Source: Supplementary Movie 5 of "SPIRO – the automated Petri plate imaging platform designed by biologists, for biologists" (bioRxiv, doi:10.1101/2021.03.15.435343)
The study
The authors built a low-cost robot that takes time-lapse photos of upright Petri plates inside a growth cabinet, using a brief green LED flash when it is dark, and developed assays for seed germination and root growth in Arabidopsis thaliana.

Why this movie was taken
As an example of an etiolation assay (growth without light), which needs imaging in the dark. Two vertical square 12 cm plates are shown side by side in grey: left, Control (0.5xMS medium with 1% sucrose); right, –C (the same medium without sucrose). Each plate has three sections, left to right: atg4a/b, WT (Col-0), atg5; the two mutants are autophagy-deficient. Seeds are sown in four rows. There is no fluorescent marker. The printed clock runs from 0 h to 158 h; the imaging interval is not stated. Plate holders carry a 1 cm mark. The detailed caption is missing, so the purpose and dark conditions are inferred from the main text.

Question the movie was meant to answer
How do seeds and seedlings of each genotype develop over time in the dark, with and without sucrose?

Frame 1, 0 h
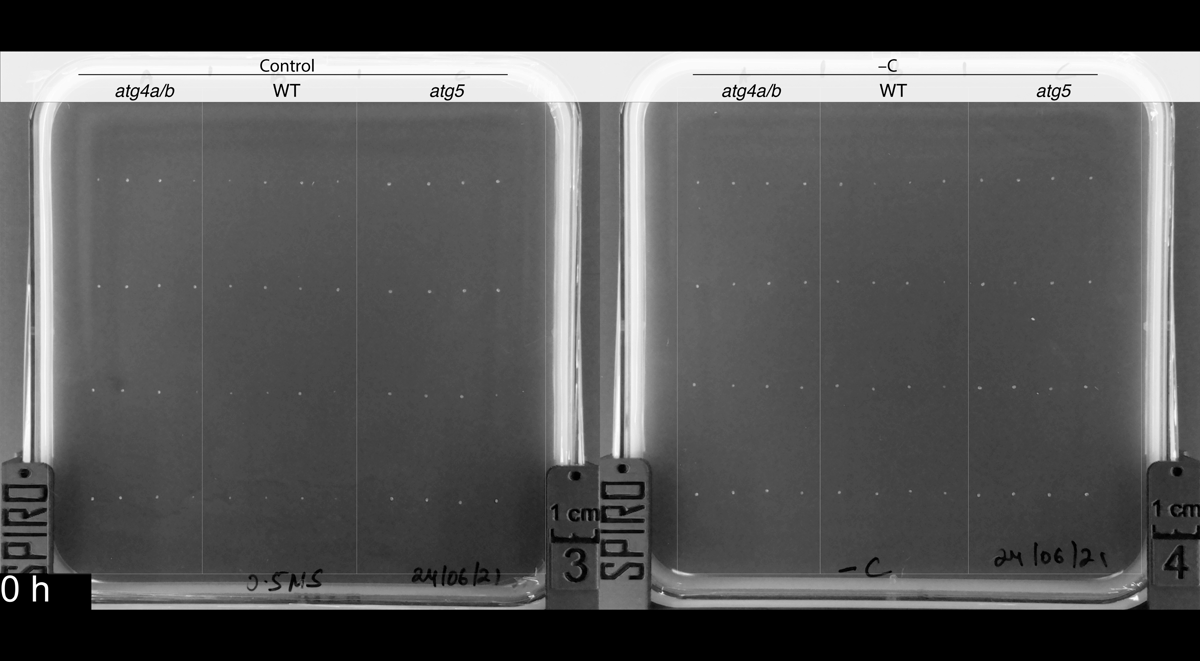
Each pale dot is an Arabidopsis seed: an embryo with a root tip, hypocotyl and two cotyledons, wrapped in a thin endosperm and a seed coat. Once a seed takes up water, the embryo restarts metabolism, the coverings weaken, and the radicle elongates and breaks through. In darkness, inactive phytochrome normally leaves PIF transcription factors and COP1 in control, so the seedling invests in a long hypocotyl with a hooked, closed apex. On upright plates, gravity should guide roots down and shoots up.

Without photosynthesis, this growth must be paid for by stored oil and protein, or by sugar from the medium. The –C plate removes that sugar. The mutants remove autophagy, which recycles cytoplasm in the vacuole: ATG4 processes ATG8, and ATG5 helps attach ATG8 to lipid on the forming autophagosome membrane. The test is whether seedlings lacking this recycling grow less well in the dark, especially without sucrose.

At 0 h every genotype on both plates is still at the seed stage, as compact dots in four rows with no radicle or hypocotyl visible. The seeds are probably already imbibing on the wet agar, but that is not resolvable here. Some seeds look fainter, which says nothing reliable about viability.

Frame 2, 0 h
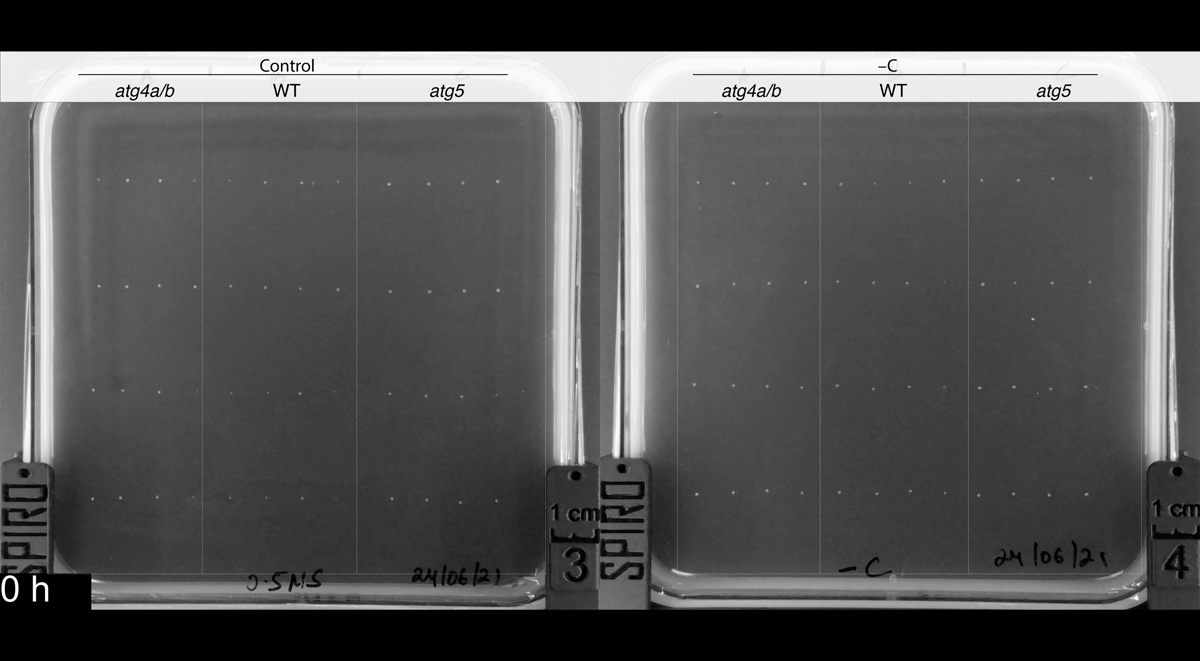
The seeds have not visibly changed: in all three genotypes, with or without sucrose, the embryos are still enclosed in their coverings, each seed remains a compact dot in its original place, and no radicle has broken out. The clock still reads 0 h, so this is expected. In Arabidopsis generally, seed coat and endosperm rupture come many hours after water uptake, once the embryo can generate enough growth force and the endosperm has weakened.

Any activity now is probably internal, such as rehydration, resumed respiration and translation from stored mRNAs, and none of it can be seen at this scale. The lack of difference between genotypes or media therefore says nothing yet about autophagy or sugar supply. It does give a shared starting point for timing germination.

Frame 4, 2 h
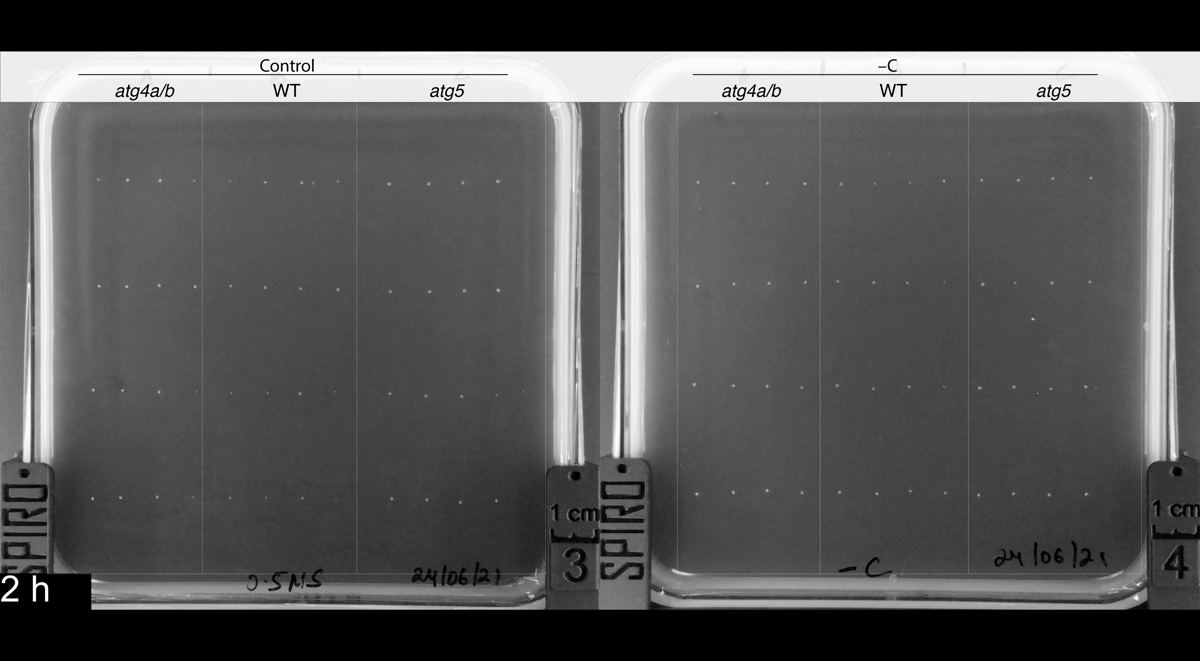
All seeds remain in the lag before germination: over these two hours no radicle has broken through in any genotype on either medium, and each seed is still a compact dot where it was sown. Two hours is short for Arabidopsis, in which radicle emergence usually takes about a day or more after seeds are moved to germination conditions.

The embryo's axis cells probably still need to loosen their walls and build enough growth force, while gibberellin signalling promotes weakening of the endosperm over the root tip. Neither can be seen here. In other work, this early phase draws mainly on reserves already inside the seed, so missing sucrose would not be expected to show yet. The matching stillness of wild type and mutants shows only that none has germinated early; it does not test whether autophagy matters once seedlings begin spending their reserves on growth.

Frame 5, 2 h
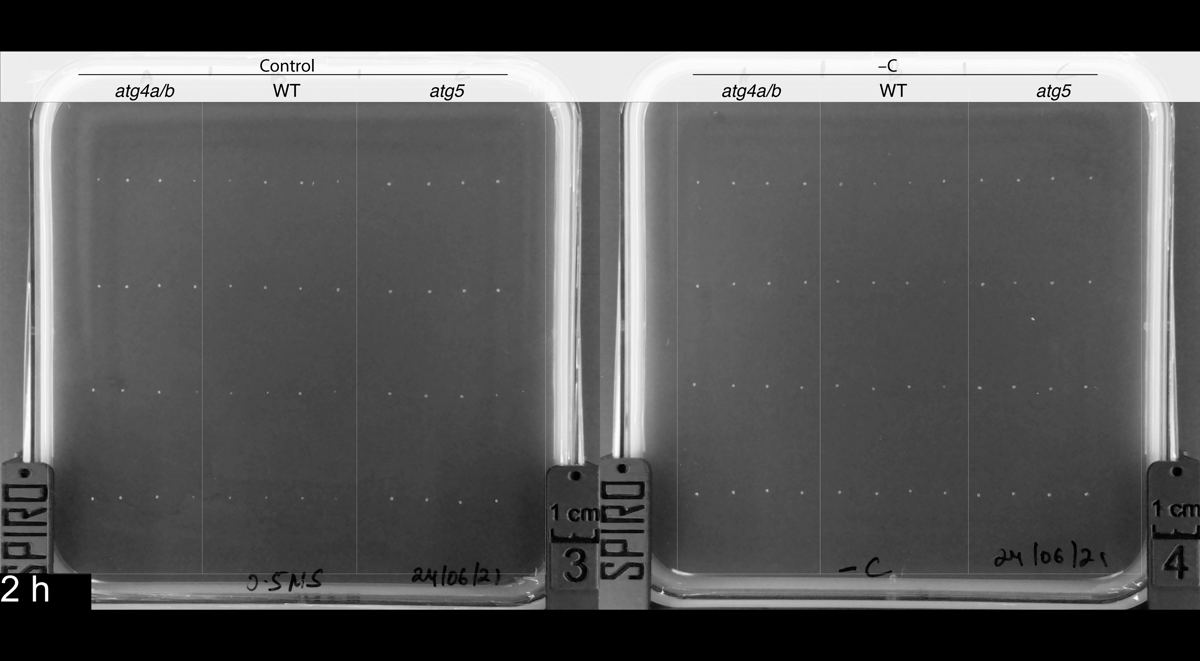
The seeds did not visibly change: the clock still reads 2 h, and in every genotype on both media the embryos remain inside their coverings, with no radicle emerging and no seed displaced. Even the close view of *atg4a/b* and wild type on sucrose shows the same compact seeds, so less than an hour or so of further imbibition has produced no growth that can be measured at this scale.

This fits a seed still waiting on its own internal preparation, in which the embryo probably continues to repair and restart its metabolism before its axis cells can elongate. Germination timing therefore remains unscored for all six combinations of genotype and medium, and neither the loss of autophagy nor the lack of sucrose has yet been put to the test.

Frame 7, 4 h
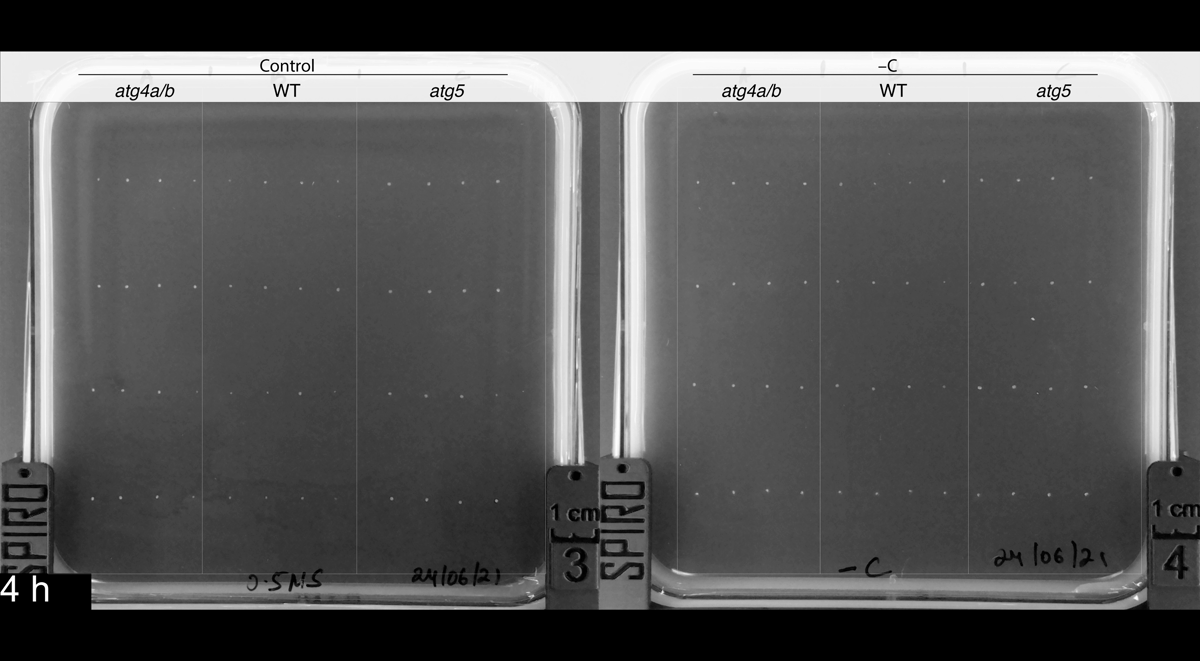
The seeds are still in the lag before germination: between 2 and 4 h no radicle has emerged in *atg4a/b*, wild type or *atg5* on either medium, and every seed remains a compact dot where it was sown. The embryos have therefore not yet begun growth that is visible from outside, and there is still no effect of sucrose or autophagy to score.

Darkness could also affect how long this lag lasts. In other work, Arabidopsis germination is promoted by active phytochrome, which removes the repressor PIF1 and so allows gibberellin synthesis and response. Light received before the dark period, during sowing or a deliberate pulse, probably sets this switch, though the movie does not show what treatment these seeds had. If germination later proves uneven, differences in dormancy or light history would need to be considered before blaming the *atg* mutations.

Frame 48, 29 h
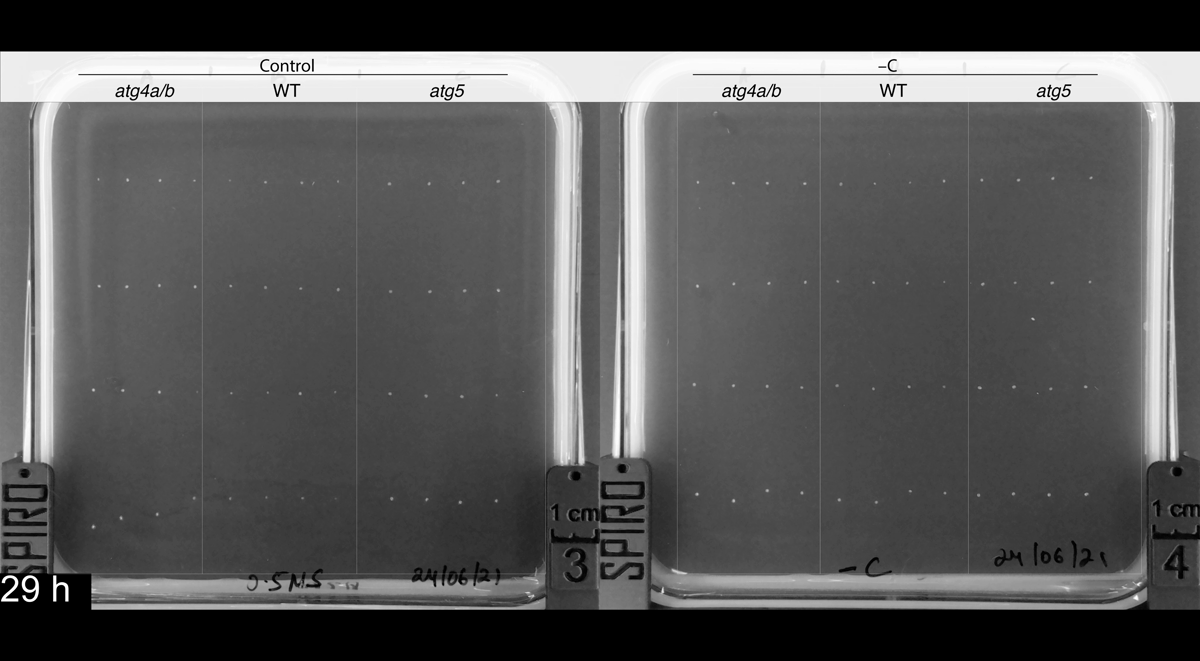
The seeds are still without visible radicles at 29 h: in all three genotypes on both media, each remains a compact dot with no root trailing from it. Tiny radicle tips could be missed at this scale, but no seedling is growing measurably.

On sucrose, three *atg4a/b* seeds in the bottom row have moved down by about 4–6 mm, and without sucrose two wild-type seeds and one *atg4a/b* seed in the bottom row have slipped by about 2 mm. These seeds moved whole, left no root or hypocotyl behind, and stayed put from 25 to 29 h. On sucrose the slide came between about 15 and 18 h, when bright curved edges of liquid ran around the moving seeds, so free water carried them rather than growth. Imbibed Arabidopsis seeds release pectin-rich mucilage, which can help hold them to agar, but it did not hold these.

The embryos are probably completing endosperm weakening and starting cell expansion in the lower axis. With wild type equally delayed, neither missing autophagy nor missing sucrose has shown an effect, and the slipped seeds' later growth must be measured from their new positions.

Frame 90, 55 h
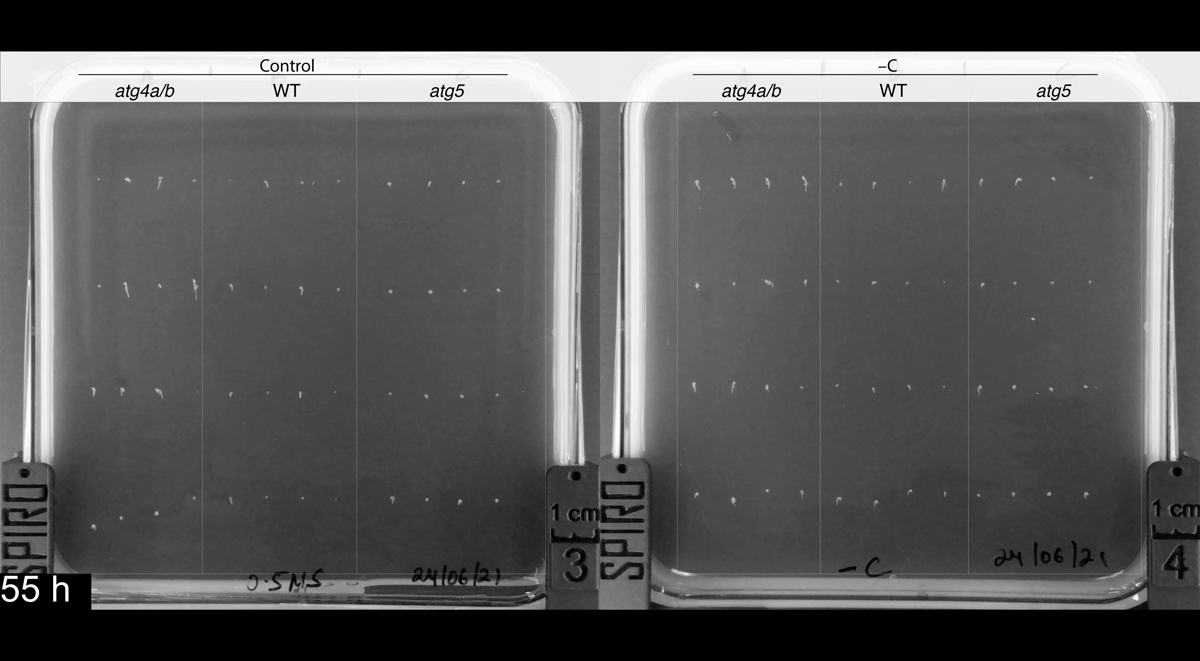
Germination has now begun: from about 40 h, when the first *atg4a/b* root showed on sucrose, to 55 h, radicles broke through in some seeds of all three genotypes on both media. The embryo's lower axis has generated enough turgor-driven growth to breach the weakened coverings, and most protruding roots point downward, probably because sedimenting amyloplasts in their cap cells are already steering growth. Tall hypocotyls are not yet visible.

Emergence is uneven. Several *atg4a/b* seedlings lead, the longest reaching roughly 4–5 mm on sucrose, while many wild-type and *atg5* seeds show only a short peg or remain dots. Autophagy is thus not needed for radicle emergence here. Because *atg5* does not share the lead, a difference in seed batch or dormancy is more likely than a benefit of losing autophagy.

Seeds without sucrose are germinating in similar numbers, consistent with stored reserves paying for this step. One of the three slipped *atg4a/b* seeds has just put out a short root peg, so the slide did not prevent germination; the other two remain dots, perhaps slowed by wetter, less oxygenated surroundings or by dormancy.

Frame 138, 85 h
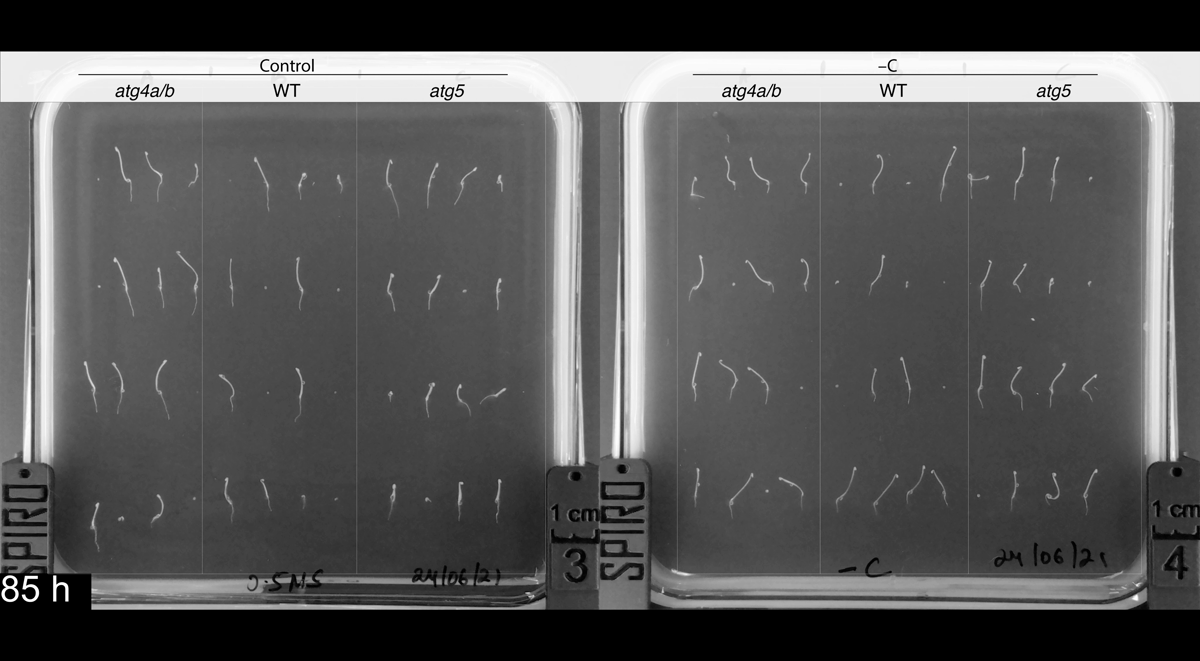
The seedlings have switched from germinating to etiolated growth: between 55 and 85 h hypocotyls rose to about 6–9 mm in the most advanced plants of every genotype, each tipped by a small knob that is probably the closed cotyledons and hook. Hypocotyls mostly grow upward and roots downward, although several lean or curve. The rise comes mainly from expansion of hypocotyl cells made in the embryo, so stored oil and protein can probably fund it, fitting hypocotyls that are no shorter without sucrose.

Roots are already shorter on –C in wild type and *atg4a/b*, typically about 3 mm against 5 mm with sucrose. In *atg5* they still differ little, at about 4–5 mm on both. In other work, sugar activates TOR signalling and cell division in the root meristem (PMC6547441), so darkness plus no sucrose probably limits root growth first.

Both mutants still resemble wild type in hypocotyl growth, so no autophagy defect shows. About a third of wild-type seeds remain dots, and *atg5*, though slow to start, now has more seedlings than wild type. That weakens the argument from its lack of a lead; seed dormancy remains plausible. All three slipped *atg4a/b* seeds have now germinated, two with hypocotyls and one with only a peg, so they were only delayed.

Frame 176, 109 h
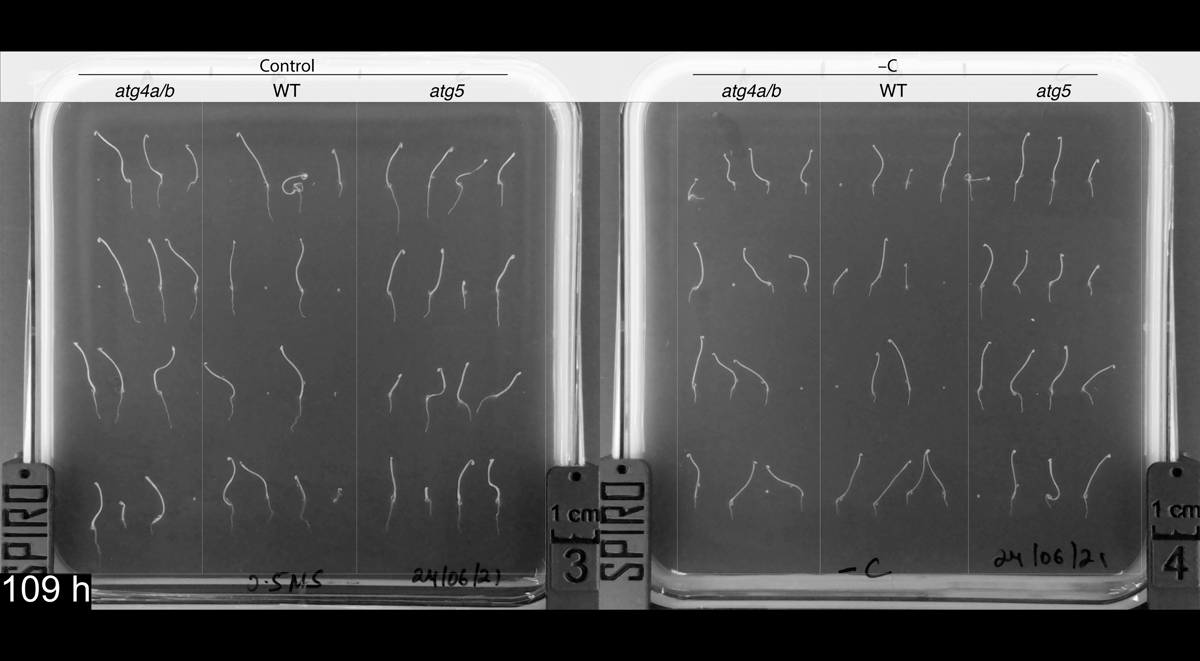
The seedlings are still in hypocotyl elongation, using cell expansion to search for light, but those without sucrose are beginning to slow. By 109 h the tallest in every genotype reach about 10–13 mm, versus 6–9 mm at 85 h. On sucrose, established hypocotyls still lengthen at about 0.15–0.2 mm per hour; without it the rate has fallen from 0.2–0.3 to roughly 0.1 mm per hour in wild type and *atg5*, and slightly lower in *atg4a/b*.

Wild-type and *atg5* plants without sucrose still stand as tall as those with it, so oil and protein reserves have probably paid for most of this growth; *atg4a/b* plants are already about 2 mm shorter. Roots on –C have scarcely grown since 85 h, at about 3 mm in wild type and *atg4a/b* and 5 mm in *atg5*, whereas those on sucrose average about 7 mm. This strengthens the idea that carbon shortage limits the root first; it occurs in wild type too, so autophagy loss does not explain it.

Several wild-type and *atg5* seeds started late, and the third slipped *atg4a/b* seed has now grown a seedling; others remain dots. On sucrose one wild-type seedling has coiled: its tip stayed pinned at one spot, probably in or against its seed coat, while the hypocotyl kept lengthening and buckled near its base. One *atg4a/b* seedling on –C barely grew.

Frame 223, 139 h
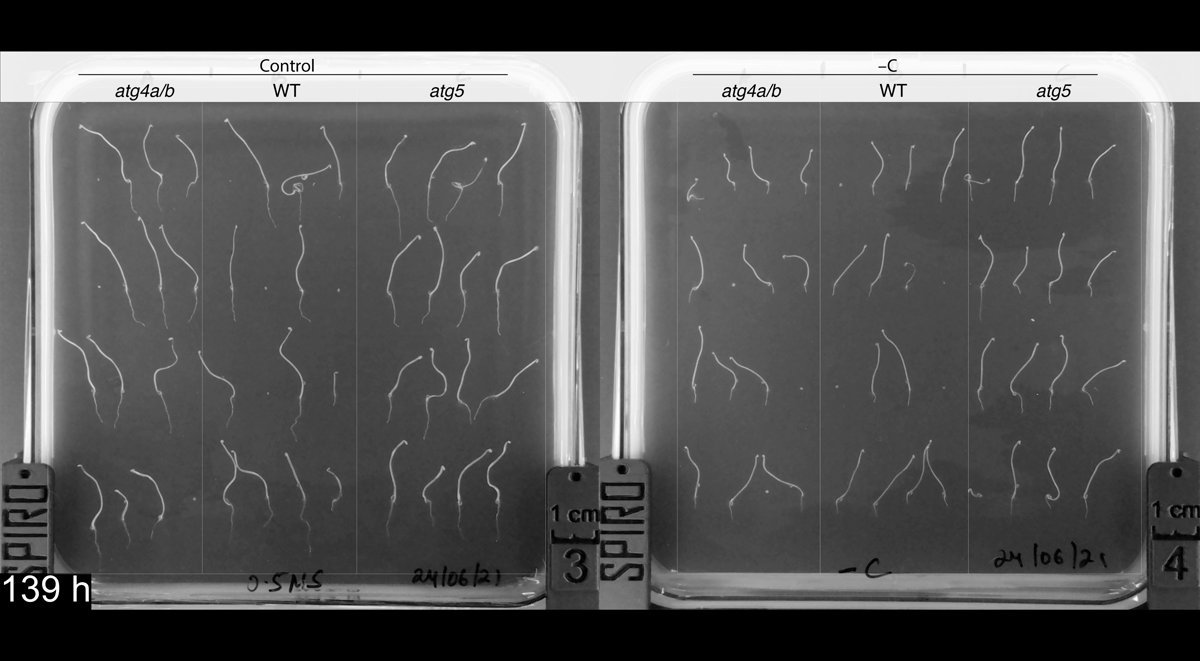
The seedlings are now separating by carbon supply: between 109 and 139 h established hypocotyls on sucrose add about 4 mm, and the tallest reach about 15–17 mm in all three genotypes. The early seedlings without sucrose gain only about 0–2.5 mm and mostly stand at 8–14 mm. Growth on sucrose is steady at about 0.15 mm per hour, still so between 135 and 139 h, while on –C it falls to a few hundredths. Imported sugar probably supplies wall material and osmotic solutes, while plants on –C are probably running down their oil and protein. Sugar may also act as a signal: in other work, sugar depletion in darkness inactivates TOR, and the growth regulator BZR1 is then degraded, partly through autophagy (PMC8153450). If that dominated here, the mutants should keep growing without sucrose, and they do not.

Latecomers still rise on both media. A wild-type seed on sucrose with only a root peg at 109 h now has a hypocotyl of about 4 mm, and one *atg5* seed on –C germinated during this interval, so age must be separated from diet. The coiled wild-type seedling's tip broke free at about 112–114 h and grew on. Roots on sucrose added about 1–1.5 mm; those on –C added almost nothing.

The wild type slows on –C as well, so carbon shortage explains this better than lost autophagy. Neither mutant shows a clear extra deficit, but survival cannot be judged from length.

